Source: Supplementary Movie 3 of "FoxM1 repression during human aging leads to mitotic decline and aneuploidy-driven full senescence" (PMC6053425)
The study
The authors compare how primary human dermal fibroblasts from male donors of different ages, from newborn to over 80 years, go through mitosis. The cells are kept at low passage number and filmed live.

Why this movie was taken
It is one of a set of high-resolution movies of single dividing cells from young and old donors. This cell is from an 87-year-old donor, with no drug treatment described for it. It expresses H2B-GFP (green, marks chromatin) and α-tubulin-mCherry (red, marks microtubules), introduced by lentivirus. Single panel, spinning-disk confocal, 60× objective; each frame is a maximum-intensity projection of z-planes covering the whole cell. Frames are 90 s apart. The printed clock is min:s; the first frame reads 00:0-180, which appears to mean 180 s before time zero, and the last reads 34:30. The event that defines time zero is not stated. A white asterisk is added by the authors in at least the last frame. No scale bar is visible in the frames supplied.

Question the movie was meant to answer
How do the chromosomes and microtubules of this cell behave as it goes through division, and what do the daughter cells look like?

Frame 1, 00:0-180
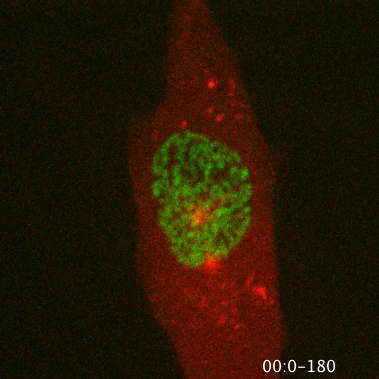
This dermal fibroblast from an 87-year-old donor is in late prophase, packing its duplicated genome for segregation while its two centrosomes prepare to build a spindle. H2B-GFP shows chromatin already condensed into separate threads, yet still confined to a smooth oval. Over the part of the nucleus away from the centrosomes, α-tubulin-mCherry is about a quarter dimmer than in the cytoplasm alongside, despite the projection. Free tubulin is therefore still kept out, and the nuclear envelope, although not labelled, is probably intact.

Tubulin is concentrated in two foci, one overlying the nucleus and one at its edge, most likely the centrosomal asters; the first sends a straight bundle across the nuclear surface. They lie well short of opposite sides, so pole separation looks incomplete. The rest of the tubulin is mostly diffuse, consistent with the interphase array having been dismantled. The smaller cytoplasmic puncta and a brighter patch farther out are of uncertain identity. The cell body remains elongated, so mitotic rounding has barely begun.

Normally, envelope breakdown lets microtubules capture kinetochores; motors and microtubule turnover then align the chromosomes, and the spindle checkpoint delays anaphase until all are attached. The movie tests how faithfully this old-donor cell does so: how long it takes, whether any chromosome lags or is misplaced, and whether each daughter forms a single, complete nucleus.

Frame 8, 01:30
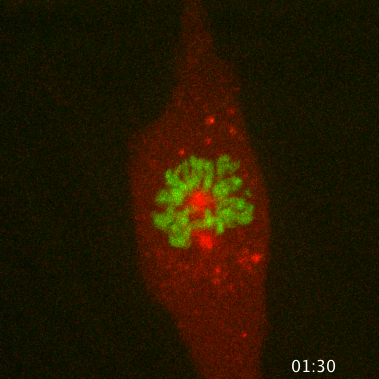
The cell has entered prometaphase, and its centrosomal microtubules are now gathering the chromosomes. The authors mark nuclear envelope breakdown (NEB) at 00:00, which defines time zero, but the envelope had probably become leaky earlier: 90 s before that mark, the tubulin-poor area over the nucleus had already filled in and the chromatin had lost its smooth outline. By 01:30 the threads have become shorter, thicker clumps, and the chromatin mass has shrunk mainly along the cell's long axis, arranged radially around one aster.

Both asters have grown brighter and broader in α-tubulin-mCherry, probably because mitotic nucleation is rising and released nuclear factors promote assembly around chromatin. Dynein at kinetochores is a likely source of the inward pull; in other human cells it drives formation of a similar early rosette, whose kinetochores ride on the sides of microtubules (PMC5832872). Contraction around the former nucleus could contribute.

A strand of tubulin has linked the two asters since 90 s before the mark, so a small bipolar spindle may already be forming. In projection the poles have drawn about a quarter closer over the same time, so the spindle is shortening or tilting in depth. One small chromatin spot lies just outside the rosette; it could be a chromosome end or a chromosome not yet gathered in.

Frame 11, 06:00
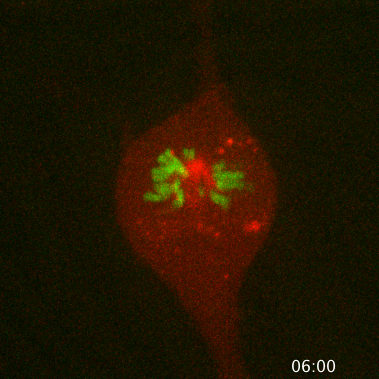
The cell is still in prometaphase, 6 min after NEB, and its chromosomes are being redistributed around the growing spindle rather than aligned into a plate. The rosette has opened on the sides facing the poles, leaving H2B-GFP mostly in two clusters flanking the tubulin, with a few chromosomes apart from them. Probably microtubules from both poles are pushing arms aside while kinetochores make lateral, then end-on, attachments.

One aster has enlarged. The other remained a separate focus until 04:30, joined to the first by a basket of fibres, and only by 06:00 has it faded to a haze. Before it faded, pole spacing in projection kept shrinking, and H2B-GFP dims strongly over the same minutes. A small bipolar spindle tilting upright, carrying this pole and some chromosomes beyond the well-imaged depth, therefore explains the change better than pole loss. Collapse of the two poles together is less likely but cannot be ruled out in projection.

Meanwhile the cell body broadens and its tails thin: mitotic rounding, typically driven by adhesion loss, cortical actomyosin and osmotic pressure, making room for the spindle. The earlier isolated chromatin spot can no longer be followed.

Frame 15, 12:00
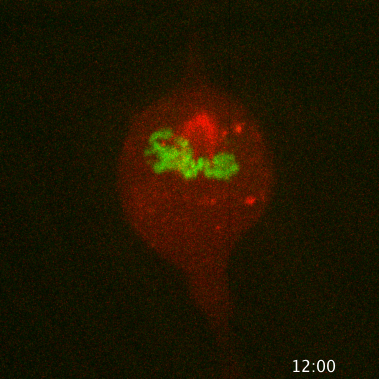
The chromosomes are congressing toward the spindle equator, but the cell is still in late prometaphase at 12 min. The two H2B-GFP clusters came together between 07:30 and 10:30 into a continuous but ragged band, while the visible pole moved off to one side and its tubulin widened into a cone facing the chromatin, much like a half-spindle. Probably kinetochore motors such as CENP-E, end-on attachment and chromokinesin pushing move chromosomes toward the equator. Rotation of the spindle, turning a chromosome ring from face-on to edge-on, could explain part of the change.

No opposite half-spindle is visible: the fibre bundles of the cone fade out within the band. Because two asters were seen joined by fibres up to 04:30, the band favours a tilted bipolar spindle with one pole out of well-imaged depth; a spindle that has collapsed to one pole is less likely. A chromosome beside the visible pole dimmed by 09:00 and can no longer be distinguished; it may have joined the mass or moved in depth. At one end, chromatin still curls poleward, so alignment looks incomplete and the checkpoint is probably still active.

The body has rounded further as both tails narrowed.

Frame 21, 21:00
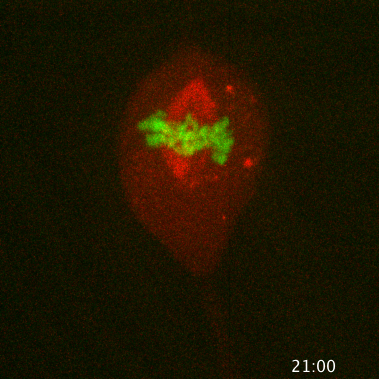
The spindle is now visibly bipolar, which argues strongly against collapse to one pole. At 13:30–15:00 fibre bundles from the known pole began to curve together among the chromosomes, ending in a second focus. From 16:30 that α-tubulin-mCherry extends beyond the chromosomes, and by 21:00 it tapers to a second, somewhat fainter pole. Pole spacing in projection grew by almost a third between 15:00 and 21:00. Probably this pole rotated into well-imaged depth, as the briefly ring-like chromatin at 18:00 suggests; growth of this half-spindle could contribute. The spindle now lies roughly along the cell's long axis, where cortical dynein and retraction fibres often guide it.

Chromosome alignment did not advance steadily. The band bowed and loosened, and at 15:00–16:30 some chromatin lay beside the first pole. By 19:30 it had merged into a flatter band, probably through congression, though rotation may exaggerate this. At 21:00 the plate is tighter but ragged at its ends, so the cell is near metaphase. No sisters have visibly separated. The checkpoint may still be restraining APC/C-Cdc20, but its silencing would precede separation by minutes and cannot be seen here.

Rounding continues as the broad tail retracts, leaving a faint strand.

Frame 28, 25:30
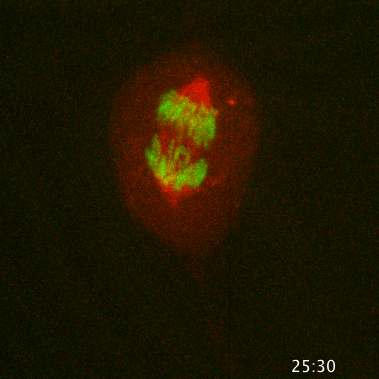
The cell has satisfied its checkpoint and entered anaphase: separase has presumably cut the cohesin holding sister chromatids together. The plate was most compact at 22:30, with both half-spindles prominent. At 24:00, which the authors mark as anaphase onset 24 min after NEB, it loosened along the spindle axis. By 25:30 there are two clearly separated H2B-GFP sets. Because APC/C-Cdc20 usually needs minutes to destroy securin and cyclin B1, the checkpoint was probably already silenced by the time the plate was tightest.

Most of the movement looks like anaphase A: chromatin-to-pole distances shorten as kinetochore fibres depolymerise, and each set narrows toward its pole. The poles move apart by only about 14%, accounting for roughly a quarter of the separation between the sets, perhaps early anaphase B, though tilt could contribute.

Thin chromatin strands and a small loop trail from one set into the midzone, where weaker tubulin remains. The strands could be long arms. The loop lies at the leading edge of this trailing chromatin and could instead be a chromatid held back by merotelic attachment; with centromeres unlabelled, this frame does not decide. No furrow is visible yet.

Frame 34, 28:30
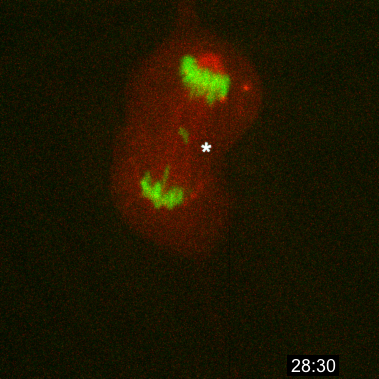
The cell is in late anaphase and has left a chromosome, or part of one, behind at its equator. The small loop seen at 25:30 stayed nearly stationary as the main sets withdrew. By 27:00, when the authors label "Anaphase lagging", it was a detached arc, and at 28:30 it is a short, isolated H2B-GFP piece midway between them. Another thin projection remains joined to one set and may be an arm.

Merotely, one kinetochore pulled from both poles, is the likeliest cause, because the checkpoint typically misses it. An acentric fragment is possible; no chromatin bridge is visible.

Pole separation increased by nearly a fifth between 25:30 and 27:00, indicating anaphase B, probably driven by midzone sliding and cortical pulling. One pole's tubulin has since faded. The chromatin set on that side lost about a third of its H2B-GFP signal at the same time while the other did not, so this half of the cell has probably tilted out of well-imaged depth; kinetochore-fibre disassembly could add to it. The laggard's visible length is uncertain for the same reason.

The elongating cortex now indents, more strongly on one side, near the laggard's level: furrowing has begun, presumably through RhoA-driven actomyosin. The laggard's destination is undecided.

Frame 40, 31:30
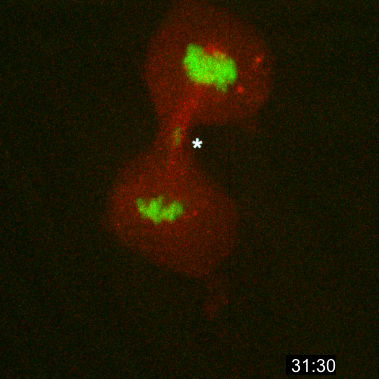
The cell is in telophase, and its cytokinetic furrow is closing around the lagging chromatin. The cortex, mostly indented on one side at 28:30, was pinching from both sides by 30:00 and is now a narrow neck, presumably drawn in by an actomyosin ring. As it closes, α-tubulin-mCherry gathers from a loose midzone into a bundle through the neck, as expected when constriction compacts antiparallel microtubules, normally crosslinked by PRC1 and centralspindlin.

The laggard remains about midway between the main sets, drawn out along the bundle. It is dimmer than at 30:00, but the main set on the dimmer side of the cell faded as well, so depth rather than loss of chromatin may explain that. Balanced merotelic pulling or passive confinement among these microtubules could hold it there; its fate is still open. The other thin projection shortened into its set by 30:00, supporting the arm interpretation.

The sets are about a quarter farther apart than at 28:30, consistent with continued anaphase B, though the daughters moving apart may add to it. The better-imaged set has become slightly broader and its separate chromosomes harder to tell apart, and its polar tubulin has shrunk, consistent with kinetochore-fibre disassembly. Envelope reassembly cannot be judged without a marker.

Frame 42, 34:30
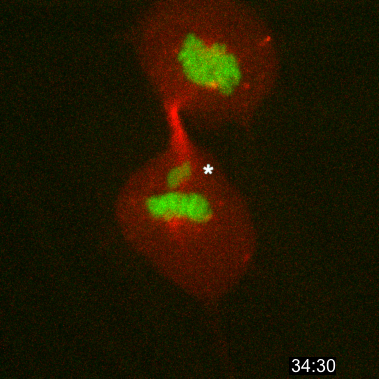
The daughters have resolved the laggard's destination: it has cleared the closing neck and entered one cell, yet a narrow gap still separates it from that daughter's main chromatin. At 33:00 it was stretched at the mouth of the neck; by 34:30 it is a broad oval beside the main set. Since the two main sets hardly changed separation, the laggard itself moved, probably through residual kinetochore pulling or displacement by the compacting midzone.

In the other daughter, H2B-GFP has become smoother and over a third larger in area since 31:30, consistent with decondensation as Cdk1 targets are dephosphorylated. In the receiving daughter, the main set and the laggard brighten as they broaden, so a return to better-imaged depth contributes there, and the laggard's true earlier size is unknown. The authors describe this as micronucleus formation, but without an envelope marker or later frames, incorporation into the nucleus cannot be excluded. Its arrival there does not prove aneuploidy: in human colorectal cancer cells most laggards end in the correct daughter (discussed in PMC6505630).

Midzone microtubules have compacted into a bright intercellular bridge, still unsevered, while tubulin appears at the receiving daughter's polar side, probably its centrosomal aster, either regrowing or returning to view.

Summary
To divide its genome, the cell must attach each pair of sister chromatids to opposite spindle poles before separating them. This fibroblast had condensed its chromosomes 3 min before the marked nuclear envelope breakdown (00:00), with its two asters incompletely separated. Tubulin was then still excluded from the nucleus but had entered 90 s later, so the envelope probably opened slightly before the mark. A small fibre-linked spindle was visible until 04:30; by 06:00 one pole had faded from view and the chromosomes flanked the tubulin as the cell rounded. They formed a ragged band by 12:00, loosened, then realigned. Spindle rotation probably contributed: a second focus reappeared at about 15:00 and was a clear pole by 21:00.

The plate was tightest at 22:30. Anaphase began at 24:00, as marked by the authors, presumably after the checkpoint released APC/C. By 25:30 the sister sets had parted, mostly by approaching their poles; pole separation then followed. One chromosome or fragment stayed at the equator (27:00–28:30), probably held by merotelic attachment. The furrow closed around it by 31:30 while midzone microtubules bundled. By 34:30 it had entered one daughter, still separate from the main chromatin, as chromatin smoothed and a microtubule bridge joined the daughters.

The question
The movie answers the question clearly for the visible sequence and partly for its cause and outcome. Chromosomes aligned on a bipolar spindle (21:00–22:30) and mostly segregated into two sets (25:30), but one piece lagged from 27:00 and was isolated at 28:30. Microtubules changed from asters to a spindle, then to a midzone bundle and intercellular bridge (31:30–34:30). At 34:30 each daughter has one main chromatin mass, and one also has a smaller separate mass, which the authors call a micronucleus. Without kinetochore, chromosome-specific or envelope labels, merotely, aneuploidy and an enclosed micronucleus remain unproven. The authors' movie of a neonatal cell shows 21 min from marked breakdown to anaphase, against 24 min here, and no visible laggard; one cell of each age cannot establish an age effect.

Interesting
First, the asters were close together around envelope breakdown. In other cells, insufficient separation at this stage can increase attachment and segregation errors (PMC7262599), so it may have seeded the laggard. Confidence is low: in the authors' neonatal movie the asters lay even closer in projection, yet the chromosomes separated without a visible laggard, and depth hides true spacing. Measuring 3D centrosome distance with a centrin marker in many cells, then relating it to lagging, would test this.

Second, polar tubulin was unequal: one half-spindle was stronger at 21:00, and only its pole remained prominent at 28:30. The laggard later entered the other daughter. Unequal microtubule nucleation could bias forces, but tilt is the likelier explanation, because H2B-GFP on the weak side dimmed at 28:30 and brightened again by 34:30. Single z-planes and γ-tubulin labelling could separate these.

Third, the laggard left the closing neck late and looked broader by 34:30. The movement is clear, but its cause is not: residual kinetochore pulling or midzone displacement. The broadening may reflect decondensation, a return to better-imaged depth, or both. CENP-A and envelope markers, midzone ablation and longer filming would reveal its cause, and whether it rejoins the nucleus.

